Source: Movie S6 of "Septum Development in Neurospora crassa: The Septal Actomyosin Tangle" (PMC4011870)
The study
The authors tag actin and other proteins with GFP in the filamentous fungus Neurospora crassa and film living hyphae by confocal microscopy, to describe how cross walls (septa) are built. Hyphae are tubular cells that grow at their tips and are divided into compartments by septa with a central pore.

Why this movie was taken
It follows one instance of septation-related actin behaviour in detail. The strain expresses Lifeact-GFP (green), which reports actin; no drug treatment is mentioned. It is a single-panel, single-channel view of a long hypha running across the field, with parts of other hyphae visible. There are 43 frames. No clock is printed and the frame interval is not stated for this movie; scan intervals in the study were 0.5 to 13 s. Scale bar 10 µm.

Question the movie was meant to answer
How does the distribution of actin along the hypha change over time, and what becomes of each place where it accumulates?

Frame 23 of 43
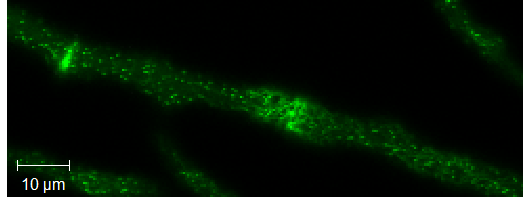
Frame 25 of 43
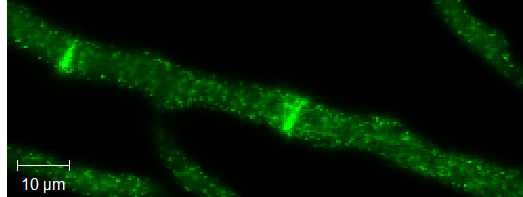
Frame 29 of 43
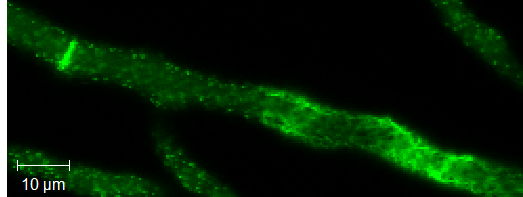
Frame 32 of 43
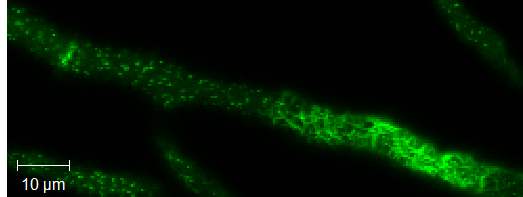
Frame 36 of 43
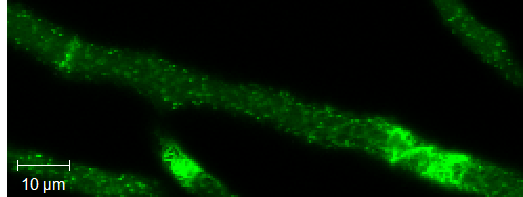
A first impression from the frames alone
A ring-like actin band dissolves and the hypha places its next band about 25-30 µm farther along. Frames show a dense transverse Lifeact-GFP band at frames 25-26 that falls to a small cortical remnant by frame 27, reopens as mesh (29-32) and disperses to patches by about frame 35. The first ring stays sharp at frames 25-29 in a similarly deep plane, so defocus alone does not explain the loss. The final band lies roughly 70 µm from the first ring, against about 43 µm for the lost one. Inference: a ring-like structure may not commit a site, and a site too close to an existing septum or branch may be abandoned, which would correct compartment spacing. Alternatives are a weakly anchored, incomplete band, or later re-formation at the second site after the movie ends.

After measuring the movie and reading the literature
A forming cross-wall ring dissolves and relocates
In one fungal hypha a band of actin that was starting to become a cross wall fell apart and a new one formed about 28 micrometres farther along, an event the authors of the movie already named, pictured and described as an aborted ring.

A hypha of Neurospora builds a cross wall by gathering cortical actin cables into a tangle, which condenses into a ring and constricts. In this movie the first site does so normally. The second, about 44.5 µm farther on, starts the same way and fails. This is one event in one hypha; none of four other movies opened shows a complete loss.

What cannot be tested comes first. A single optical plane and a single label do not show whether the band was a closed ring, whether the site was committed, or why it failed.

The failure itself is seen. Relative to a quiet stretch of the same hypha, signal at the second site falls from 3.7 at frame 20 to 2.4, 2.0 and 1.4 at frames 25-27, reopens as mesh (2.8 at frame 30), and is at background from about frame 36. The first ring's peak ratio is steady over frames 25-27. The mesh drifts forward about 7 µm and fades, while a tangle farther along condenses at 73 µm.

Two measurements count against an easy reading. The optical setting jumps at frames 24-25, exactly when the band looks sharpest. And in Movie S4 a band falls from 3.9 to 1.7 beside an unchanged sharp ring, then recovers to 6.2. A sharp first ring therefore does not exclude a focal effect or a temporary dip. What settles it is that nothing returns in later frames, and that the authors' figure ends with a finished ring elsewhere and none at the lost site.

The event is not new. The paper calls it CAR abortion, names this movie so, plots it in Figure 4B, and describes dispersal and reassembly at a distance.

The proposed reason, spacing correction, is not supported. The final spacing is nearer the reported 93 µm mean for leading hyphae, but the authors call the lost site the expected one, and Movie S4 keeps two septa 6.5 hyphal widths apart, against 6.3 for the abandoned site. The paper's remark that the tangle stayed unusually small is a simpler hint.

I also asked whether the new site starts before the old one is gone. It does, at frames 23-24, with every reference tried. But Movie S4 shows the same overlap in a normal septation, so this is probably the ordinary forward relay of actin. A side-hypha band in Movie S1 fades as the movie ends; it may be a second abortion, but that is unresolved.

The nearest other work opened concerns a mutant (PMC3998894) or a manipulated cell (PMC2654139). This is a confirmed, already reported observation.

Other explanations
1. Defocus or a temporary dip only (under 5%). For: optical jumps; in S4 f40-46 a band sinks to an edge remnant beside an unchanged sharp ring and later returns, so the first reader's argument from the sharp first ring is unsafe. Against: nothing returns in f34-43 and Fig. 4B shows no ring there.
2. Spacing correction (about 15%). For: leading-hypha septa lie 93±2 µm apart (SEM, n=36), and 73 is nearer than 44.5 µm. Against: the authors call the lost site 'the expected site'; S4 keeps two septa 254 px apart in a 39 px wide hypha, 6.5 widths, while the lost site was at 6.3 widths (44.5 µm over about 7.1 µm). The branch part of the idea is untested.
3. Later re-formation at site 2 (under 5%). Against: Fig. 4B at 18:05.
4. Loss by competition with the next tangle (about 10%). For: far site rises at f23-24, before the band has gone. Against: site-2 signal was already falling from f20 (127 to 68 by f24), and normal septation in S4 has the same order: the next site rises from f26 (1.28) while mesh beside the first ring is still 3.58 and clears only by about f31, with no rise in the gap.

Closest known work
Nearest: PMC4011870 (opened), the same recording and the same event; only the kymograph numbers are added here, nothing biological is left as new. PMC3998894 (passages opened): N. crassa Δmst-1 has a misorganized SAT, slow SAT-to-CAR transition (8:30 versus 2:30 min in wild type), open spirals unable to constrict and closely spaced septa; a mutant defect, not wild-type abandonment and relocation. PMC2654139 (passages opened): grasshopper spermatocytes reuse actin from a broken ring in a new one, but after micromanipulation and along spindle microtubules. PMC3419747 (abstract in search only): fission-yeast rings collapse under stress. PMC5952172 (passages opened): its 'actin ring' is the endocytic collar behind the tip, not relevant.

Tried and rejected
Bleaching and repeated frames: rejected. Pure defocus: rejected for the lasting loss, kept as a possible contributor to the sudden look at f25. Spacing rule: not supported in hyphal widths; S4's bar has no printed value and its automatic measurement was contaminated by the border, so widths were used. Early start of the new site as something special: rejected as the same order occurs in S4. S1 side-hypha band as a second abortion: unresolved; about 60 px from its neighbour against 142-145 px in the main hypha, but the movie ends too soon and S4 shows such dips can recover.

